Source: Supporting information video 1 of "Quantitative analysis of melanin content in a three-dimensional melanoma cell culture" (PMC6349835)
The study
The authors grow B16 mouse melanoma cells (lines B16F10 and B16F1) in flat 2D culture and in 3D culture, measure melanin by light absorbance, and test depigmenting agents.

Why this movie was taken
It belongs to the basic description of the 3D culture step, in which suspended cells are placed in a hanging drop (25 µL of medium with 0.24% methylcellulose, 500 to 2,000 cells; 1,000 was the number chosen for the assay) on an upturned dish lid. It most likely shows untreated B16F10 cells in one drop; the caption does not give the cell line, culture format or cell number, so this is inferred from the text. Single greyscale panel, apparently transmitted light without a fluorescent marker, taken with a compact imager inside the incubator. One frame every 30 min; the printed clock runs from 00:00:00 to 47:30:00 (hh:mm:ss). No scale bar is visible in the frames supplied.

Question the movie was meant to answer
How do the positions, contacts and overall arrangement of the cells change over about two days in this culture, and when?

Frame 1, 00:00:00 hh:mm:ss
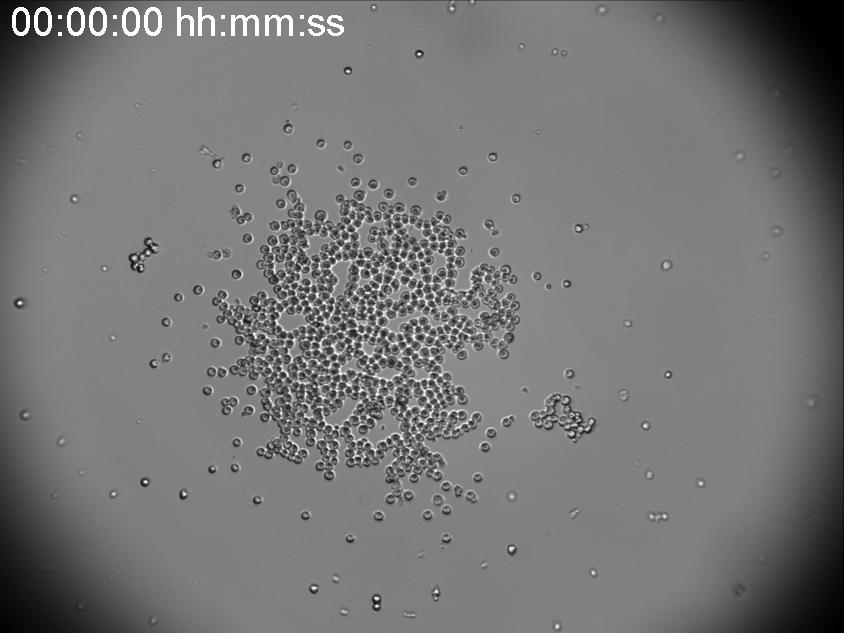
These are probably B16F10 mouse melanoma cells in a hanging drop, a culture that gives them no solid surface to spread on. In such drops, suspended cells sink to the curved air-liquid interface at the bottom, where crowding lets them meet. Methylcellulose thickens the medium and favours aggregation. Elsewhere, cadherins at cell-cell contacts, coupled to contractile cortical actomyosin, pull loose aggregates into compact spheroids, while division adds cells. The movie tests how far and how fast these cells go down that route. It cannot report melanin content directly, since the contrast is mainly refraction by the cells.

At the start, most cells have already gathered into one loose raft, probably through settling before the clock began. They are still round and individually outlined, as expected of detached cells whose cortical tension is not opposed by attachment to a substrate. The raft looks largely one cell thick: neighbours touch, but open gaps, single-file chains and a ragged border remain, so the group has not compacted. Single cells and a few small clusters lie outside it, some out of focus and so probably at other heights. Touching could reflect crowding alone or early adhesion; whether neighbours stay together as the raft moves should help distinguish these.

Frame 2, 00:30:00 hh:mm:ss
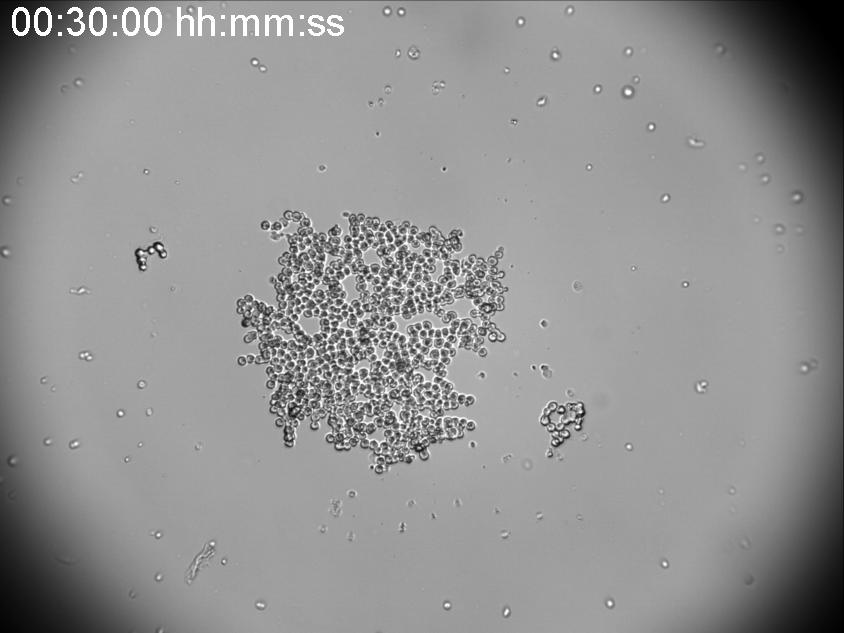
The raft is drawing in and probably collecting its nearby stragglers, most likely because cells are still sliding down the drop's curved lower surface. In half an hour its outline has shrunk modestly and the halo of single cells around it has almost gone. Loss from all sides fits settling better than directed crawling, though single cells cannot be followed across this interval and some may have drifted away.

Several internal gaps remain recognizable while the border moves inward, so many neighbours have kept their relative places. That favours early cell-cell adhesion, although packing alone could also preserve the pattern. At the margins, cells now bunch and overlap in places, so the layer is probably beginning to pile up there. Most cells remain round and distinct, so this is gathering rather than strong compaction.

The two outlying clusters have rearranged but barely approached the raft, so inward transport is uneven.

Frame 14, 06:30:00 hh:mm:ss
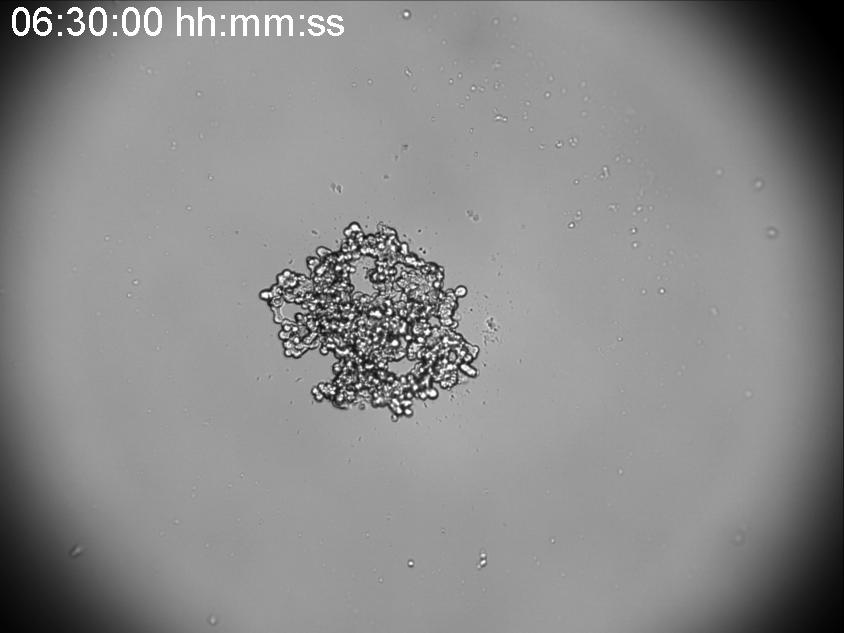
The melanoma cells have gone from gathering to rearranging as a cohesive group, whose footprint is now about 40% smaller than at 00:30. Shrinkage is quickest in the first two hours: the original gaps close into a tightly packed sheet, then the margins thicken into ridges, as if cells were piling up or the edge folding. Both outlying clusters have left their positions by 01:00 and probably joined the raft, while a fresh halo of single cells appears and then thins, suggesting that settling continued.

From about 03:30 the overall area changes little, but the sheet opens into thick, branching cords around new holes. Gravity alone should keep closing gaps, so this favours adhesion, with cells probably increasing mutual contact and cortical tension pulling the sheet apart locally. A chain of cells is longest at 04:00, bends by 05:30 and is no longer distinct at 06:30, consistent with linked cells being drawn back in. Darker, brighter-edged cells suggest greater thickness, though focus may contribute. Individual cells still bulge at the border, so this is not yet a compact spheroid.

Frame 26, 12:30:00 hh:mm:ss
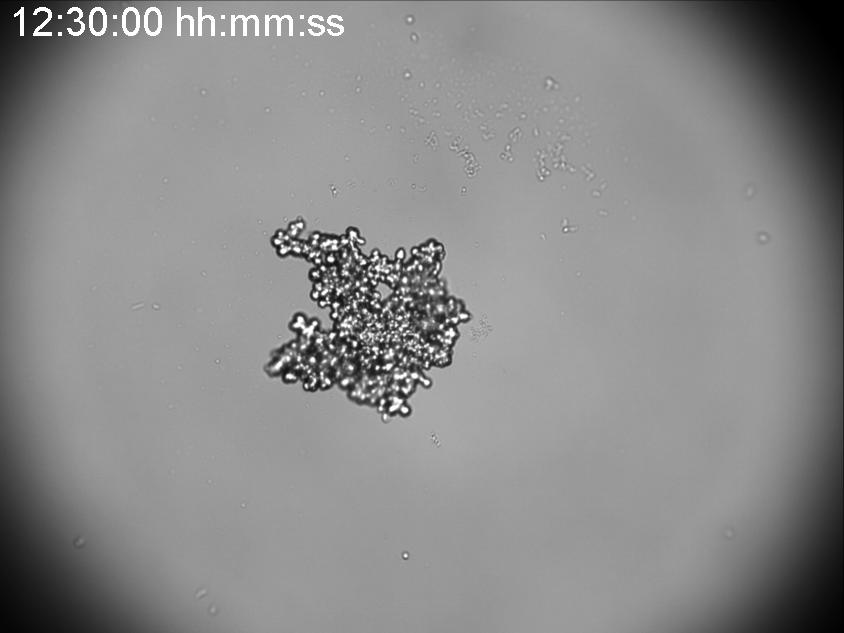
The melanoma cells are now reshaping as a thick, lobed tissue that folds, bends and turns rather than simply rounding up. The footprint shrinks by about a fifth to its smallest at 09:30, then widens again to end only slightly below its 06:30 size, so compaction is real but short-lived.

A long arm extends by 07:30 and is shorter and blurred by 08:30. Between 08:30 and 09:00 the whole body probably turns by roughly 50 degrees, carrying this blurred lobe and a forked arm around with it, and between 12:00 and 12:30 it turns about as far again in the same direction. A notch seen at 09:00 deepens into a cleft between two lobes by 12:00. Parts slip out of focus while neighbours stay sharp, so the lobes probably also tilt or fold out of the plane. Debris beside the aggregate barely moves, which argues against bulk flow and for forces within the group, perhaps actomyosin tension transmitted through adhesions or crawling. Tipping of a top-heavy aggregate remains possible.

The large holes of 06:30 have mostly closed, yet clefts and arms at 12:30 show that rounding does not dominate, consistent with weak or short-lived contacts. Division could add thickness, but none can be identified here.

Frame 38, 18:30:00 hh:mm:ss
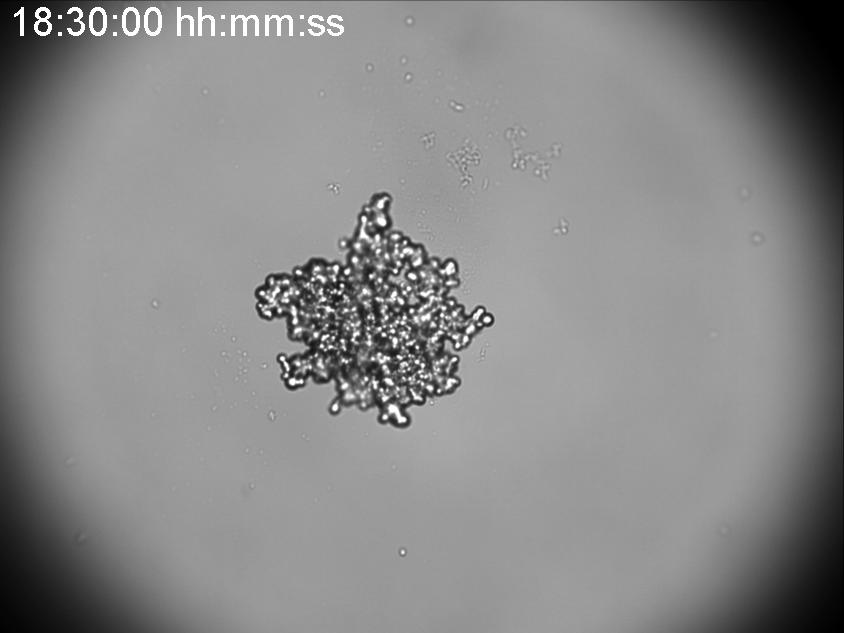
The melanoma aggregate is healing its clefts by bringing lobes together, while the whole body turns back and forth and still throws out and retracts arms. Between 13:00 and 13:30 it turns by more than 50 degrees, reversing its last turn and carrying the deep bay with it. The two arms bordering the bay curve toward each other at 14:30; the body then swings partly back by 15:00, and the bay is largely filled by 15:30, leaving a notch that is almost gone at 18:30. Once lobes touch, new cell-cell contacts probably keep them joined, as in other fusing aggregates.

A narrow arm remains at 16:30, bends by 17:30 and is a short, blunt stub at 18:30, consistent with linked cells being pulled in by contractility or crawling. Nearby debris shifts much less, which argues against bulk flow, and arms that keep their places through the turns show that the group hangs together.

The body is fuller, but its footprint is about a sixth to a fifth larger than at 12:30, so filling is not net compaction. Unfolding into the focal plane or unseen division could both add area.

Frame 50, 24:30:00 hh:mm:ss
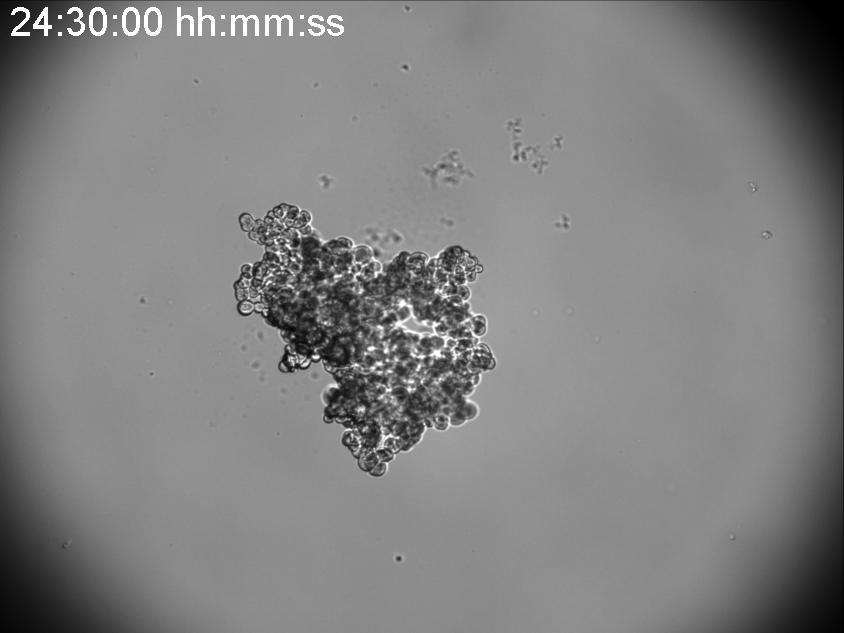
The melanoma aggregate is opening up again, so its cells are still renegotiating contacts instead of settling into a compact spheroid. A hole breaks through one flank by 20:30, leaving a thin bridge of cells along the outer edge. The bridge holds as the hole widens by 23:30, suggesting that linked cells bear tension while contacts inside give way, though lobes tilting apart could also expose a gap. A cleft also deepens on the opposite margin from 22:30, dividing the body into two broad lobes. The hole is only a slit at 24:30, probably because its borders were drawn or folded together.

The hole lies on the other side of the terminal arm from the bay that filled earlier, and that seam stays joined, so closed contacts can last here while a different part of the sheet gives way. The footprint meanwhile grows by about 15% up to 24:00, through spreading, unfolding or added cells. Nearby debris clusters change little, again favouring forces within the group.

The abrupt darkening at 24:30 comes with a focus change that also darkens the debris, so it is not evidence of melanin or of cell growth. Sharper rim cells are still round, showing little surface smoothing after a day.

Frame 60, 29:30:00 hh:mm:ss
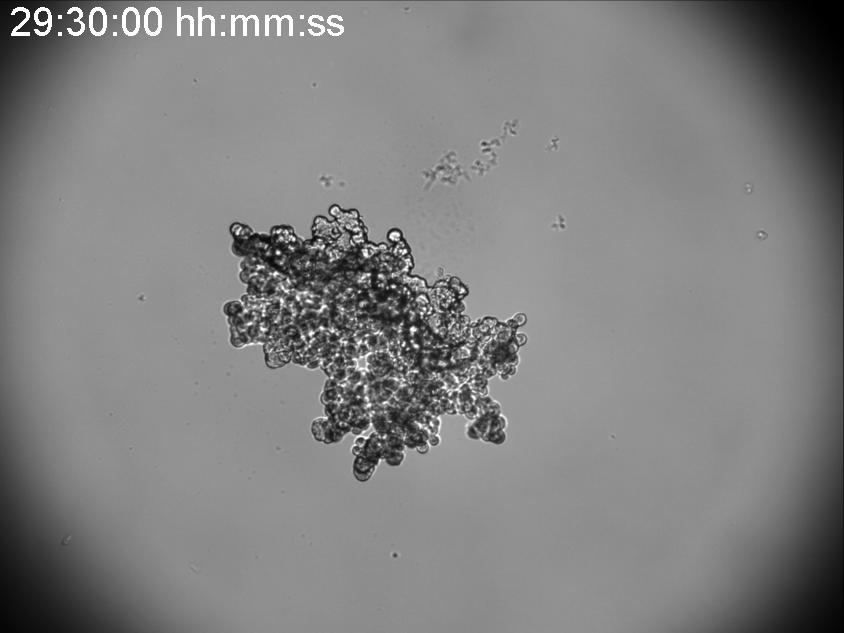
The melanoma aggregate is flattening and folding rather than rounding up. By 26:00 its footprint has broadened by about an eighth, then stays nearly constant to 29:30. Its lower-density parts show single cells with light between them, so cells have probably spread into a thinner layer or unfolded into the focal plane; division could add area but is not identifiable.

The slit from 24:30 only narrows at 26:00 and gapes again, probably the same opening, at 26:30 to 27:00. Beside it, cells bridge the mouth of a notch by 26:00 and enclose a second gap. Both are largely gone at 29:30, so contacts keep opening and re-forming along this margin. From 26:00 a dense ridge develops along one edge, with a fringe of cells at a different focus beyond it, as if the layer were creasing under uneven cortical tension. Between 27:00 and 29:30 the ridge and opposite lobes turn together, showing that cohesion carries through the group. A terminal arm narrows by 28:30, then shortens into a blunt stub.

One debris cluster has moved to its neighbour by 27:00 while others barely shift, so debris is a less perfect marker of still fluid than I assumed.

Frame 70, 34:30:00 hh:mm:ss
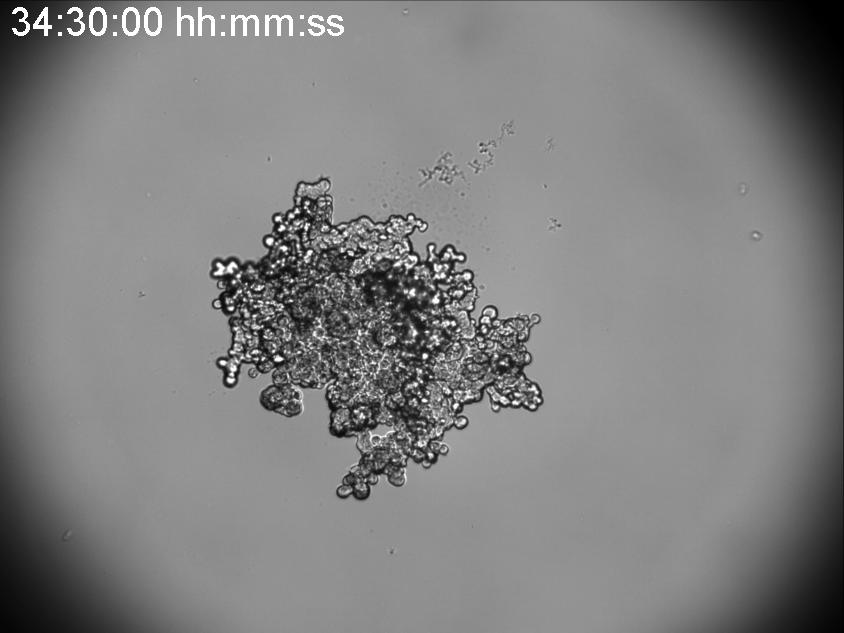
The melanoma aggregate is growing broader and denser at once, so flattening alone, which I emphasised last time, no longer explains its spread. The light gaps between interior cells shrink while the footprint expands by nearly a quarter in five hours, which points to added cells, probably by division, although no mitosis can be identified and unfolding of hidden layers could contribute.

The crease at the edge is being reorganised into the body. By 32:00 its darkest part is a compact patch, and by 33:00 this is a broad thick zone with cells at other heights beside it, as if layers were overlapping. A slit inside the opposite flank at 31:30 to 32:00 is closed by 32:30, while a small group of cells works loose from that flank and hangs from it by 33:00, so contacts still break and re-form.

The rim stays unsettled: the terminal arm lengthens by 33:00 and is shorter at 33:30, with a small gap at its base that persists, and a new arm projects at 34:30. Strong cohesion would smooth these away, so local pulling, crawling or proliferation still outpaces surface rounding.

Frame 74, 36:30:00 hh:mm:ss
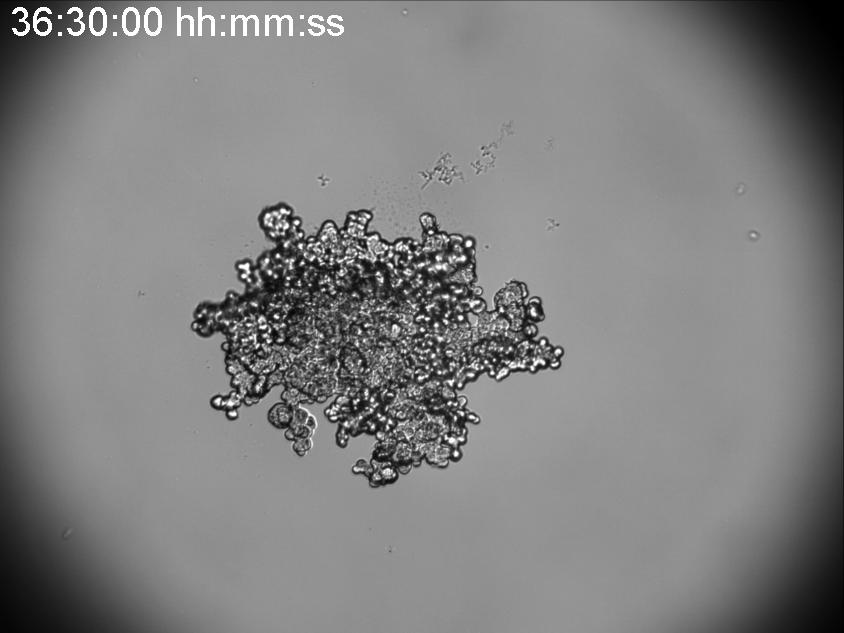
The melanoma aggregate is turning slowly and shuffling its cells while it keeps growing: its footprint gains about 5% in two hours and neither its long nor its short axis contracts. The body and its side arms swing together by some 10 to 15 degrees, opposite to the turn at 27:00 to 29:30, so adhesion still carries through the group.

The thick zone stretches into a ridge across the body by 35:30, then breaks up into a broader belt of refractile cells by 36:30. The layer is probably creasing and then relaxing as contractile tension shifts, although tilting through focus would look similar.

The gap at the base of the lower arm becomes an open cleft by 35:30 and is largely closed at 36:30, as the arm shortens and broadens into the body. Elsewhere a columnar arm shortens and its tip gathers into a rounded knob, whereas a compact flank clump lengthens into a short chain by 35:00 and stays extended. Such opposite local behaviours, beside nearly still debris, favour local contractility, crawling or contact remodelling over drop flow. Small groups can evidently round up, but the whole aggregate still does not.

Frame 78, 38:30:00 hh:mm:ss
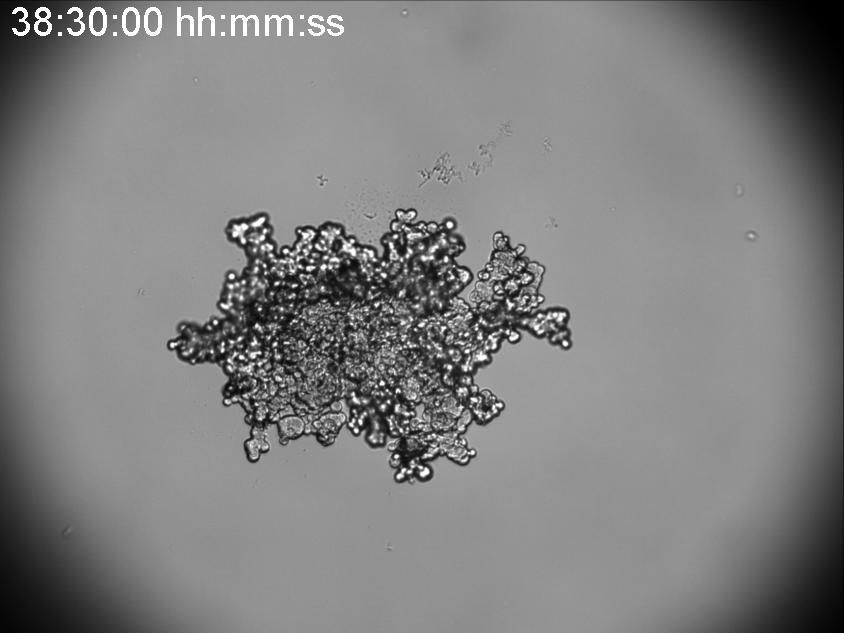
The melanoma aggregate is closing one side while pulling apart on another as it keeps spreading, its footprint up by about 8% in two hours with no compaction. The bay beside the lower lobe closes within the first half hour, as a dangling group with one large, smooth-outlined cell swings up against the margin. That group is still lodged there at 38:30, so the new contacts have held for at least 90 minutes, though earlier closures here have reopened.

On the opposite flank, the side arm swings upward by 37:00, partly because the whole body continues its slow turn. A small gap at the arm's base by 37:30 becomes a narrow cleft by 38:30, and the arm's end forks. The neighbouring lobe turns dense and blurred from 37:30, so it is probably thickening or tilting out of plane, which could pull this junction open.

The arms at both ends reach outward, making the aggregate nearly a tenth longer while its width holds. Debris stays nearly still, again favouring uneven contractility or crawling over drop flow. Rim cells remain round, so surface smoothing is still weak; division may be supplying cells to these arms, but none can be identified.

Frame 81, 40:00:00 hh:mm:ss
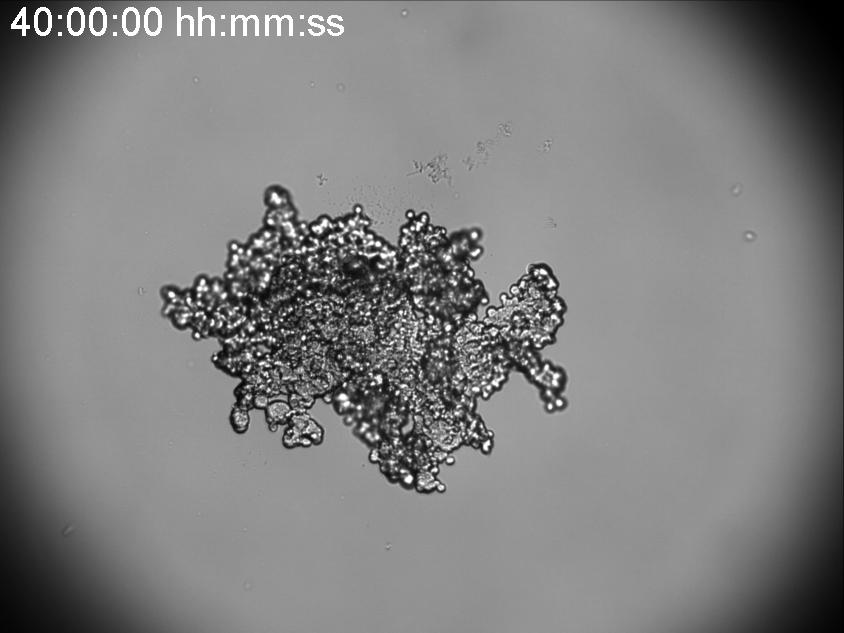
The melanoma aggregate is turning as a joined body while shearing at its weaker links. Arms on opposite sides swing the same way around it: the forked side arm starts by 39:00, while the far-end arms move mostly after 39:30. Debris barely shifts, so bulk flow is unlikely. Uneven contractility or crawling, or a shift in weight, could be turning the body through its adhesions.

The lower lobe does not share this turn; the dangling group with the large smooth cell moves away from it, reopening the bay. I made too much of that closure lasting 90 minutes: the group stays attached to the main body, but its contact with the lower lobe was temporary. Within that lobe a hole opens by 39:00 and narrows by 40:00, as the ragged end gathers into a tapered wedge, probably through local contraction or folding. The forked arm's main branch also broadens into a fan. Local consolidation still brings no overall rounding.

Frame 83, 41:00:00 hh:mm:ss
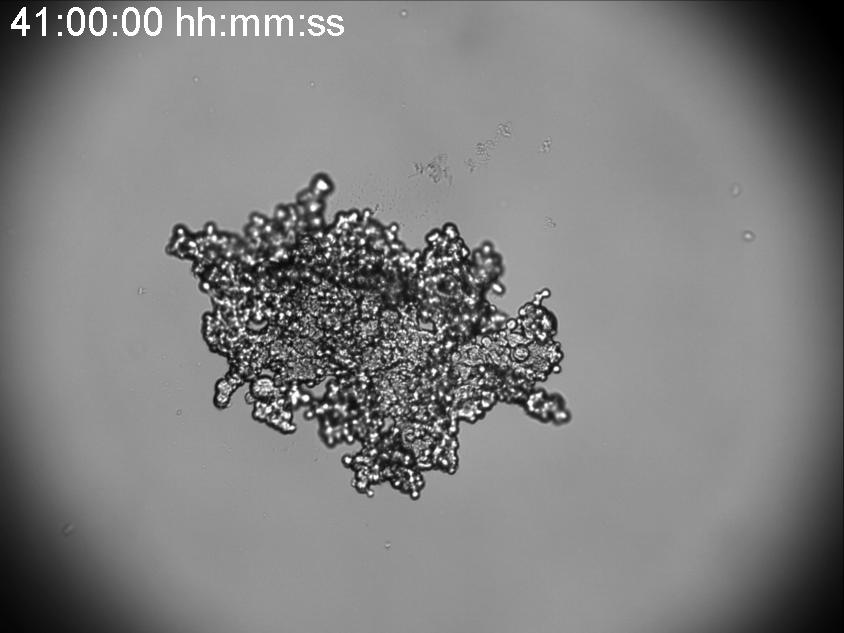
The melanoma aggregate is turning with tighter coupling between its parts: the far-end arms, side arms, dangling group and lower lobe all swing the same way around the body, by roughly 10 to 15 degrees in an hour. The lower lobe resisted this turn in the last interval, so its link to the body now transmits the motion. Nearby debris clusters hardly move, which again favours contractility, crawling or a weight shift over bulk flow.

Contacts are still being exchanged meanwhile. By 41:00 a few cells bridge the bay between the dangling group and the lower lobe, leaving a small gap behind them. A small opening appears by 40:30 in the flank above the dangling group and persists, and another lies at the foot of the lobe beside the fan-shaped arm, as uneven tension would produce. The lower lobe's tapered end splays into knobs, so the consolidation I described there was short-lived. The fan-shaped arm narrows, then becomes stubbier and lumpier.

A dense belt across the body, with blurred arms beyond it, suggests folding or tilting. There is still no overall rounding.

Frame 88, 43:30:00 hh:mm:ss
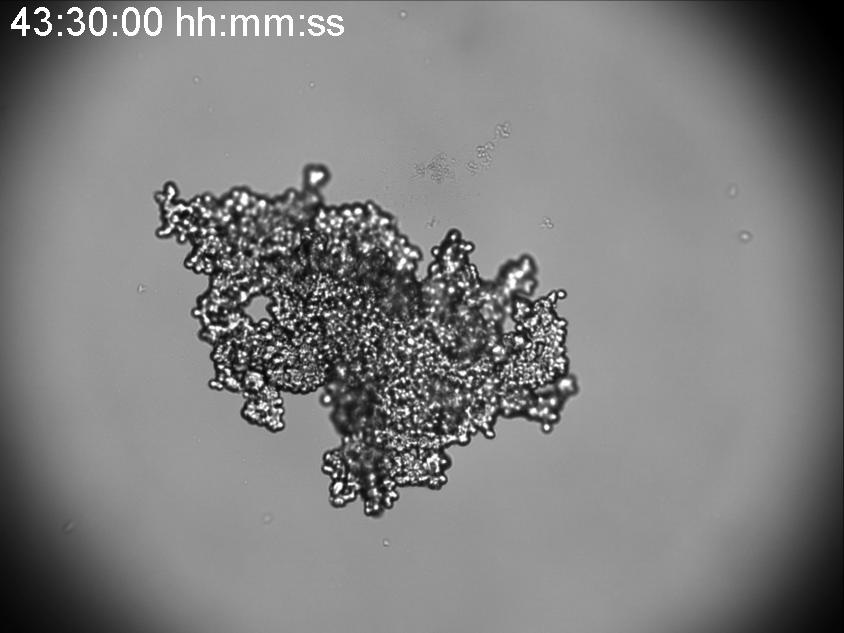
The melanoma aggregate is folding loose parts onto itself while tearing thinner regions open, and it grows wider without rounding: its footprint gains about 12% in two and a half hours. The few cells bridging the bay lose their link to the dangling group by 42:00. The blurred clump on the lower lobe's side of the bay is then drawn inward from 42:30, and by 43:30 it overlaps the body as a dark mass, probably a flap folding over or under its neighbours.

In the flank above the dangling group, the small opening first seen at 40:30 becomes a clear hole by 42:30 and a rounded opening by 43:30, with a narrow band of cells holding its outer edge. That fits tension carried by the band while weaker contacts give way, though tilting could also expose a gap.

The chain beside the fan-shaped arm lengthens until 42:30, then folds into a stub by 43:00. This abrupt recoil, beside almost still debris, favours contractility or released tension over drop flow. The interior becomes denser while the outline widens, which folding alone would not do, so added cells are likely, though no division can be identified.

